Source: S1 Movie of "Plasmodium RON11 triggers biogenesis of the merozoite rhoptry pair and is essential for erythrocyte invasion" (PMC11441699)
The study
The authors made a parasite line, RON11apt, in which RON11 is under tetR-DOZI aptamer control: the protein is made when anhydrotetracycline (aTc) is in the medium and is depleted when aTc is left out. RON11 sits in the neck of the rhoptries, secretory organelles of the merozoite (the form released from one red blood cell that can enter another). They ask what RON11 does in the blood-stage cycle.

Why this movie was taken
It is the control condition, RON11apt parasites grown with aTc for 48 h (RON11 present), for comparison with a movie made without aTc. Live imaging of recently released merozoites with host red blood cells; single greyscale panel that looks like transmitted light, with no fluorescent marker described. The white arrowhead marks the merozoite of interest. Printed clock 00:00 to 02:08 (apparently min:s; 129 frames, so about 1 s apart). Scale bar 5 µm.

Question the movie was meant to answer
How do the marked merozoite and the red blood cell it touches behave over time when RON11 is present?

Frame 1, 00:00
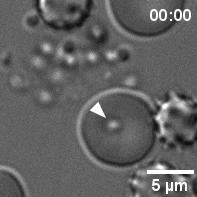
A malaria merozoite, a cell little more than 1 µm long that must enter a new red blood cell soon after release, appears to have just met a potential host. The marked parasite lies over the face of an 8 µm red cell whose outline is still smooth and round, so the host shows no visible response yet. The merozoite could be touching the membrane or hovering just above or below it; one focal plane cannot decide. Other merozoites lie scattered nearby, as expected shortly after a schizont ruptures.

From other work, invasion runs in steps: surface ligands grip and deform the red cell, the merozoite turns its apex toward the membrane, and micronemes and rhoptries discharge. Rhoptry-neck RON proteins enter the host membrane and bind AMA1 on the parasite, forming a tight junction through which an actin-myosin motor drives the parasite into a vacuole. The host often then crenates into a spiky echinocyte before recovering.

Three other red cells are already spiky, two of them beside this host and one beyond the scattered merozoites, perhaps from earlier parasite contact, though crenation has other causes. With aTc supplying RON11, the movie sets the baseline: does this merozoite deform the host, enter, and trigger crenation? RON11 and rhoptry discharge themselves are unlabelled, so only cell behaviour can report on them.

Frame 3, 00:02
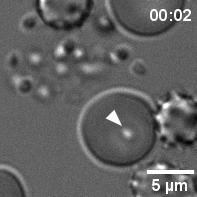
The marked merozoite has not yet committed to this host: it travels about 1.7 µm across the red cell's face in 2 s, in two similar steps along one heading. A parasite anchored by a tight junction could not wander like this, so it is either free just off the membrane or held by weak, reversible contacts, probably surface-ligand binding if it is touching at all.

The red cell stays smooth and round, with no dent or membrane wrapping, so the strong grip that usually precedes invasion is not yet evident.

The motion does not reveal its motor. Merozoites can glide with actin-myosin at roughly this speed in other work, but Brownian motion moves a cell this small about as far, and the unattached merozoites nearby shift by similar distances in various directions. Two aligned steps are too few to choose. The stage probably precedes rhoptry discharge, so it does not yet test RON11.

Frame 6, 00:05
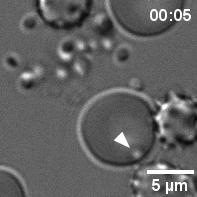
The marked merozoite is still exploring this red cell rather than settling: it slows almost to a stop, then shifts nearly 2 µm toward the rim within the last second. The brief slowing could be a short-lived ligand contact, but one or two small steps are also what random motion would give.

The unevenness weakens the case for steady gliding. In other work, *P. falciparum* merozoites glide at around 0.6 µm/s (PMC13212327), well below that last jump. Diffusion, or a tether that let go, fits better. A pale neighbour, probably another merozoite, takes steps as large with reversing direction and ends beside this host's opposite edge, so two parasites may now be near the same cell.

The merozoite also looks fainter at the rim, probably because it changed depth or orientation; this is not evidence of entry. The host shows no clear dent or wrapping around it, so neither strong deformation nor a tight junction is evident, and RON11 function remains untested.

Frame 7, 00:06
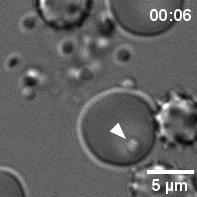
The marked merozoite is still sampling this host without being fixed to it: it turns back from the rim and moves about 1.2 µm inward over the red cell's face in 1 s. This reversal further weakens the case for steady gliding and fits Brownian motion, or rolling on weak, short-lived ligand bonds. The parasite also looks larger and clearer again, supporting a change of depth or orientation, not entry, as the cause of its faintness at the rim. A fainter patch lies about 1.2 µm from it over the same face; it may be another merozoite at a different depth, so the arrowhead may not always follow one cell.

The second probable merozoite shifts nearly 1 µm along the host's opposite edge while staying close beside it, which could be loose surface contact or chance.

The host membrane remains smooth beside both parasites, with no visible dent or wrapping. Strong ligand-driven deformation has therefore not begun, and a tight junction is unlikely, so the steps where RON11 might matter are probably still ahead.

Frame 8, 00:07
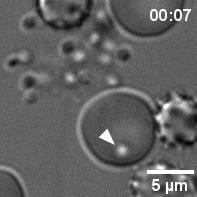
The marked merozoite is still mobile on or near this host: if the arrowhead follows one cell, it moves about 1.3 µm in 1 s, on a new heading that skirts the rim. It ends almost where the fainter patch lay a second ago, so this could instead be that second body coming into focus. Free diffusion would carry a body about 1 µm across roughly this far each second, so no motor is needed, although brief, weak ligand contacts remain possible.

The surrounding parasites support this reading. Several dark, merozoite-sized bodies barely move, probably because they are stuck to the coverslip, while the pale ones rearrange by a micrometre or more. The marked merozoite looks and moves like the pale group, which probably floats at another depth; its now rounder, more compact form fits a change of depth or orientation.

The second probable merozoite at the host's far edge shifts about 1.6 µm and now sits slightly off the membrane, so its earlier closeness was not firm attachment.

The host stays smooth and undented, leaving the RON11-relevant steps untested.

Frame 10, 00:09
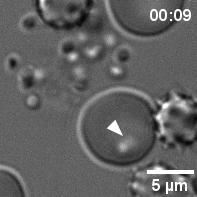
The marked merozoite stays over one patch of the host, but nothing shows that it has attached. It moves about 0.5 µm toward the rim, then about 0.7 µm back inward, ending only about half a micrometre from where it began. These steps are shorter than most earlier ones, so brief surface-ligand contacts could be slowing it. Two short steps are also within the range of Brownian motion, and the reversal again argues against steady gliding.

The parasite fades and then reappears with a faint body joined to it on the side toward the host's centre. This is either a second merozoite partly overlapping it or the long axis of one tilted cell. The apex cannot be identified, so this is not evidence of the reorientation that precedes invasion.

The second probable merozoite at the far edge drifts well clear of the host, confirming that its earlier closeness was not stable binding.

The host remains round, with no visible dent or wrapping. Strong deformation and entry have not begun, so the steps that could depend on RON11 are still unseen.

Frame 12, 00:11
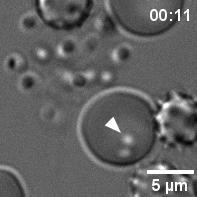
Two merozoites now seem to be over this host. The faint body joined to the marked parasite resolves into a second one by 00:10, and the pair stands about 1.4 µm apart at 00:11. Their gap widens and their brightness reverses, so they probably change depth independently, though two ends of one tumbling cell cannot be fully excluded. The arrowhead follows the inner body. Some earlier steps and fadings may therefore have mixed two parasites.

If identities hold, the marked merozoite moves about 0.9 µm, then about 0.6 µm back toward the rim, while its neighbour ends about 1 µm closer to the rim. Such separate, reversing motion fits diffusion or brief ligand contacts, not a tight junction. Free merozoites nearby rearrange just as much.

The host stays round, without a visible dent or wrapping by either parasite, so invasion has not visibly begun and RON11 remains untested.

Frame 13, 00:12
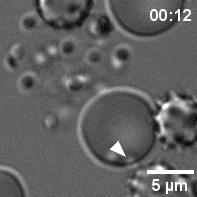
Both parasites over this host are now close to its lower rim, still moving rather than anchored. They stand about 2 µm apart, more than a merozoite's length, which strengthens the case for two separate cells over one tumbling cell. Which is which is unclear: if the arrowhead stays on the inner body, that parasite moved about 2.2 µm in 1 s, but if the pair swapped labels, the marked one moved only about 1 µm. Either step is possible by diffusion, and neither fits a tight junction.

Both bodies are faint against the edge, probably from a change of depth or overlap with the rim, so their fading is not evidence of entry.

A third pale body, probably a free merozoite about 1 µm away a second ago, now blurs into the host's opposite edge. The rim is brighter there, but overlap alone could explain that, so contact is only possible.

The host stays round without a clear dent or wrapping, so ligand-driven deformation has not visibly begun.

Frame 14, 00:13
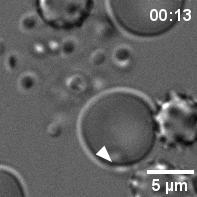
The marked merozoite has probably reached the host's outer edge, but it is still moving rather than anchored. The arrowhead now points toward a bright body just outside the lower rim, while a fainter body lies about 1.6 µm away over the red cell's face. If the two kept their places, the marked parasite moved about 1.3 µm from just inside the rim and the other shifted only about 0.6 µm. The arrowhead falls between them, so identity remains uncertain. Crossing the rim this quickly fits a parasite passing above or below the cell, by diffusion or on weak ligand bonds, and not one held in a tight junction.

The third pale body, which had blurred into the opposite edge, now stands clear of it, so its possible contact was overlap or brief at most.

The membrane beside the bright body shows no clear dent or wrapping. A side-on position would make deformation easier to see, but one frame cannot show whether the parasite will hold there.

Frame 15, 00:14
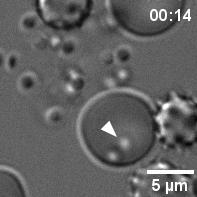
Neither parasite has held its place at the host's edge: both bodies now lie over the red cell's face, and the bright one outside the rim is gone. They are separate, similarly bright and about 1.9 µm apart, further favouring two merozoites over one tumbling cell.

Identity is still unsure. If each moved inward, they travelled about 1.5 and 1.7 µm. If instead the marked parasite went from outside the rim to the inner spot now indicated, it crossed about 2.8 µm in 1 s, less likely by diffusion, so the arrowhead may have changed parasites. Either way, the rim contact suggested at 00:13 was brief or only overlap, and no tight junction was holding that parasite.

A pale, probably free merozoite again approaches the host's opposite edge, while the stuck dark bodies barely move, so the sample itself has not shifted. The host remains round and undented, so RON11-dependent steps are still untested.

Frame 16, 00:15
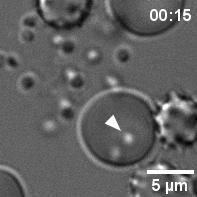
The two parasites over the host make their shortest paired step so far, and they make it together: the marked one moves about 0.6 µm inward and its neighbour about 0.5 µm in nearly the same direction, keeping their spacing near 2 µm. Both might be held on the host surface or loosely linked, but one matched step could equally be chance. The marked body brightens while the other fades, so depth or tilt is still changing.

At the opposite edge, a pale merozoite lies almost against the host, and the rim beside it has a small bright spot. This could be contact or a second parasite overlapping the edge, since two pale bodies were close by a second ago.

Dark merozoite-sized bodies also appear in new places among the free parasites, so my earlier split into dark, stuck and pale, floating groups was too strict; darkness partly reflects depth. The host remains smooth and undented, showing no sign of junction formation or entry.

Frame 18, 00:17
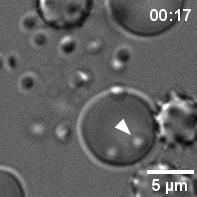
The marked merozoite is still loose on this host: it moves about 1.2 µm toward the rim, then only about 0.5 µm back along the cell's edge. Its neighbour stays within roughly half a micrometre, so their spacing widens from 2 to 3 µm. This separation strongly supports two independent cells and weakens the idea from 00:15 that they were linked. The neighbour's slower movement could reflect weak ligand binding, but two short steps are also possible by diffusion.

At the opposite edge, the bright spot and nearby pale body resolve into two parasites at 00:16. One then lies on the host's rim, bright and lengthened along it, while the other is probably the body now farther away. The rim parasite may have touched the membrane. The shading just inside could be a shallow dent, but optical overlap could produce it too.

The rest of the host stays round, and no parasite shows entry, so junction formation remains unseen.

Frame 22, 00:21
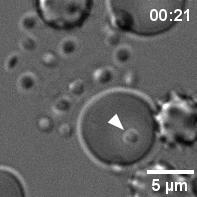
The marked merozoite has probably made its first lasting contact with this host. After a step of roughly half a micrometre inward, it stays within roughly 0.3 µm for the next three seconds, while nearby free parasites rearrange by up to a micrometre or more. Diffusion alone would rarely give three such short steps, so surface ligands are probably holding it. It also changes from a pale spot to a sharper ring with a dark centre, which suggests a new depth or orientation, not a vacuole: the host shows no visible dent and keeps its size, and no entry was seen.

Its neighbour leaves the face and lies just outside the lower rim, so that parasite was not anchored. The one at the opposite rim crosses over the face and then probably drifts off, leaving a smooth membrane, so the shading beneath it was probably overlap, not a dent.

Beside another red cell, a very dark body that has hovered there since the start now overlaps the rim. It covers about four times the area of a settled merozoite, so it is probably the residual body left by the schizont, with its packed hemozoin, and not a parasite deforming that cell. RON11-dependent steps remain unseen in the marked pair.

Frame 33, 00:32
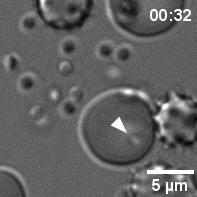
The marked merozoite is now firmly held on this host and is probably starting to enter. Through 00:27 its ring stays sharp and within about 0.2 µm of its 00:21 position, while free parasites nearby move by micrometres, which strengthens the case for surface-ligand binding, although sticking to glass beside the cell is not excluded. From 00:28 the ring loses contrast and narrows, and by 00:32 only faint bright fragments remain, within about 0.4 µm of its centre. The parasite may be tilting, pressing into the membrane or changing depth.

From about 00:27 the host's outline also begins to draw in, by nearly 0.1 µm in radius at 00:32, while other smooth red cells keep their size. In other work the vacuole membrane is made mostly from the host's own, so the red cell loses surface as the parasite goes in (PMC8206130). The coincidence fits the onset of entry about 10 s after binding, but the shrinkage is small and no junction or dent is visible.

The former neighbour leaves the lower rim and drifts away. At the opposite rim, parasites come and go; two bright spots lie along it at 00:32, but lasting contact is unproven. The large dark body on the other red cell moves off, leaving a smooth rim, then returns and crosses over the face, as a free residual body would.

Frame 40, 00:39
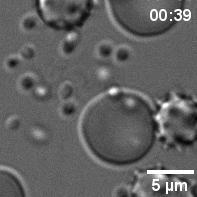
The marked merozoite is probably bound at one fixed spot on the host, and it is probably now entering. Its last fragments stay within about 0.2 µm for seven seconds and dim to a barely visible trace, while another parasite crosses the same red cell's face by micrometres. In other work, entry through the tight junction takes roughly 10 to 20 s (PMC8206130, PMC4344246), so this slow loss of contrast in place fits the parasite sinking into the cell. The host's outline finishes drawing in by about 00:35, 2 to 3% smaller in radius than before 00:25, and then holds, as a cell that has given membrane to a new vacuole might. A parasite that tilted, or lay on the far membrane out of focus, would fade in the same way but would not explain the smaller outline. The arrowhead is gone from 00:38, but that is the authors' annotation and does not prove entry. No dent, vacuole or crenation is visible.

At the opposite rim, up to three parasites gather, then shift between edge and face within a second, suggesting loose contact. The shading beneath them moves with them and leaves a smooth membrane, so lasting deformation is unlikely.

The dark body over the other red cell drifts out of view, supporting a free residual body.

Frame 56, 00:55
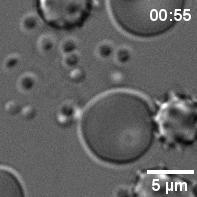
The marked merozoite has probably finished, or nearly finished, entering this red cell. Where only the faint trace remained at 00:39, a soft ring about 1.4 µm across forms from 00:47. Its dark centre is about 0.8 µm inward of the trace, which stays visible at the ring's edge until about 00:50, and it strengthens to about 0.7 µm wide by 00:55. The pale surround is not all parasite: the host's face already carried a broad pale glow at this place before binding, probably its central dimple, so the dark centre is the better candidate for the parasite. A parasite rounding up inside its new vacuole would look like this, and about 15 s from the breakup at 00:32 fits known entry times. One still attached to the far membrane and slightly out of focus could look similar, so entry is favoured, not proven.

The host keeps its slightly smaller outline and shows no spikes, so any crenation has yet to begin.

The parasites at the opposite rim slide around the edge and across the face, and the face is clear of them by 00:50. Their loss contrasts with the marked parasite's fixed position and supports specific binding there. Another parasite touches or overlaps the side rim at 00:55, without visible deformation.

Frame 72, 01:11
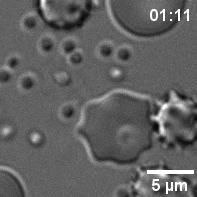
The host red cell now begins to crenate, a strong sign that the marked merozoite discharged its apical organelles into it. The outline turns slightly angular by about 01:03 to 01:06, scallops along the lower rim nearest the parasite by 01:08, and is lobed around the whole circumference by 01:11. Two smooth red cells elsewhere in the field stay smooth, arguing against a change in the medium.

In other work, echinocytosis typically starts 20 to 60 s after entry and follows most but not all invasions (PMC4344246); material or calcium passing into the host at the apical contact, or loss of membrane to the vacuole, then probably unbalances the surface until it buckles. Crenation can follow even when entry is blocked after the RH5-basigin step (PMC8206130), so it does not prove internalization. The parasite's dark centre, however, stays close to its place and grows clearer and broader, to about 1 µm, which fits a parasite in a vacuole.

Other merozoites only brush the rim. One touches the upper edge at 01:03 to 01:04, just as the outline turns angular, slips away by 01:08, touches again for a second at 01:10 and leaves. Such brief contacts are less likely triggers than a parasite held since 00:18. Entry with RON11 present is now well supported.

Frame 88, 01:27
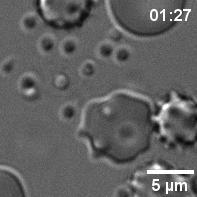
The host's crenation quickly reaches a plateau rather than building into a full spiky echinocyte. Between 01:11 and 01:14 the cell contracts abruptly, losing roughly another 4% of its mean radius; folds deepen along its lower-left edge and two small bright spots appear on its face at 01:12. The lobed shape then changes little to 01:27, apart from some smoothing of the lower-right rim. The spots stay fixed while free merozoites move, so they are probably bumps or spicules seen end-on, though newly attached parasites could look similar. One lies at the deepest fold, which fits local membrane buckling.

This fast rise and hold suggests that whatever disturbed the host's ion, water or membrane balance acted as a short pulse, though calcium and volume are not measured here.

The marked parasite stays in the same region, shifting by about half a micrometre as the host contracts, and its dark centre broadens from roughly 1 to 1.4 µm within a wider pale ring. Rounding up inside a vacuole would fit, but so would a depth change as the host deforms. Its persistence with no release strengthens the case for completed entry; host recovery has not clearly begun.

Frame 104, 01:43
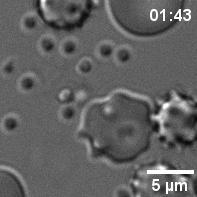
The host holds its crenated shape while the parasite inside it begins to look less round. From about 01:35 the parasite's dark centre turns from a compact disc into an uneven, elongated patch, roughly 1.9 by 1 µm by 01:43, and its pale ring becomes less distinct, all at the same site. In other work, newly internalized parasites lose the merozoite's shape and become amoeboid within minutes (PMC12116788), so this could be early remodelling in the vacuole. A tilt, a depth change or a shift in the overlying membrane could look the same. No parasite is expelled.

The host's lobes, deep fold and two bright spots barely change, so the membrane disturbance is neither growing nor resolving. Recovery usually takes 5 to 10 minutes in other work (PMC4344246).

A free merozoite touches or overlaps the host's upper rim at about 01:36 to 01:37, then moves off without attaching. Another darkens as it stops moving by about 01:36, probably settling on the glass, which supports depth or orientation as a source of that contrast.

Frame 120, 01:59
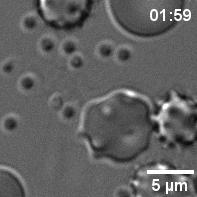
The host may be starting to relax from crenation. The fold on its lower-left edge becomes shallower, the stepped upper shoulder straightens, and both bright spots on its face soften by 01:59, as expected if they are membrane bumps flattening. The change is small and most lobes remain, so this is at most early recovery, probably as membrane, ion or water balance is restored.

The parasite stays at its site, but after 01:56 its dark centre shrinks to a small irregular patch with a brighter area beside it. It could be changing shape inside the vacuole, or tilting or changing depth as the overlying membrane moves. No parasite is seen leaving.

Another merozoite, if it is one cell throughout, skirts the host's shoulder, is about 2 µm away at 01:51, and is back at the upper rim by 01:54. At 01:59 a bright, elongated body lies along that rim with shading beneath. This could be a dent, but similar shading earlier was probably overlap, so a second attachment is unproven.

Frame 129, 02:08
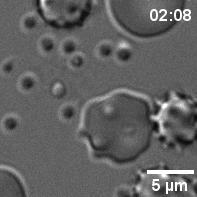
The host stays crenated to the end, with the parasite still at its site, so the movie closes after probable entry with recovery only beginning, if at all. Most lobes and the fold hold, but both bright bumps on the face are about a quarter fainter than at 01:54 while settled merozoites keep their contrast, and the cell has widened by about 1%. The relaxation suggested at 01:59 therefore continues, though it remains slight.

The parasite's dark centre fades to a faint, ring-like trace in a pale area. It may be flattening or remodelling in its vacuole, though a depth change could lower its contrast too. No parasite is seen leaving.

The elongated body at the upper rim was not attached and its shading was not a dent: by 02:00 it is about 1 µm off a smooth edge, and from 02:04 it shifts around a settled merozoite.

With RON11 present, the marked merozoite thus appears to explore briefly, bind, enter and trigger crenation. One cell shows this sequence is possible; only comparison with parasites lacking RON11 can show which step needs the protein.

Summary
A *P. falciparum* merozoite must find a red cell, bind it through surface ligands and, in other work, drive itself through a tight junction into a vacuole. Until about 00:17 the marked parasite wandered over a smooth host, reversing often, as diffusion or weak, short-lived bonds would allow. A second merozoite shared the cell's face from about 00:10, perhaps from 00:06, so some early steps may mix the two parasites. From 00:18 the parasite stayed within about 0.3 µm, probably bound by ligands. From 00:28 its sharp ring lost contrast; it broke into faint fragments at 00:32 and nearly vanished by 00:39. Between about 00:27 and 00:35 the host's radius fell by 2 to 3% and then held, as expected if its membrane went into a new vacuole. From 00:47 a soft ring with a growing dark centre formed under 1 µm away, probably the parasite rounding up, although part of the pale surround was the host's own central glow. The host became angular at 01:03–01:06, was lobed all round by 01:11 and reached a plateau by 01:14 after a further contraction of about 4%. By 02:08 the parasite's site still held a faint trace, and the host had relaxed only slightly.

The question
With RON11 present, the marked merozoite explores briefly, becomes fixed to one red cell, probably enters it and is followed by host crenation. The movie answers this partly. Attachment is well supported by the confined position from 00:18, and crenation is clear from 01:11 to 02:08. Internalization is inferred from the fading at 00:28–00:39, the host's shrinkage at the same time and the lasting ring from 00:47; a parasite on the far membrane could look similar. Timing agrees with other work: about 10 s from contact to entry, 10–11 s for entry, and crenation 20–60 s later (PMC4344246). In the companion movie without aTc, the marked merozoite is still outside its host's edge at about 03:00, although that host crenates from about 01:35; another parasite over its face keeps a sharp ring for over 45 s. Crenation therefore does not report entry, while loss of the sharp ring may. Several merozoites touch that host, so its trigger is unknown. Neither the junction nor rhoptry discharge is visible, and one cell per condition cannot show which step needs RON11; that requires counts over many events.

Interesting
1. The merozoite probably entered without visibly denting its host. Strong wrapping may be dispensable, since entry rate did not depend on it in other work (PMC8206130), or the face-on view may have hidden it. Confidence is low to moderate; fast three-dimensional imaging of a membrane-labelled host could score deformation against entry.

2. The host contracted in two steps, one as the parasite faded and a larger one as lobes formed, starting about 30 s after the parasite's contrast broke up and stopping short of a spiky echinocyte. Membrane lost to the vacuole could cause the first, and an ion, water or membrane imbalance the second. The time course is clear, its causes a guess; host volume and surface measured in three dimensions, with an actin inhibitor that blocks entry, should remove the first step but may leave the second.

3. Several other merozoites brushed this host without lasting attachment, while many nearby bodies turned dark and stopped moving. Parasites may differ in readiness or orientation, or be lost to the glass before they can bind. Loose contact is fairly clear, its reason unknown; tracking many labelled merozoites with an apical marker on non-adhesive glass would separate these possibilities.

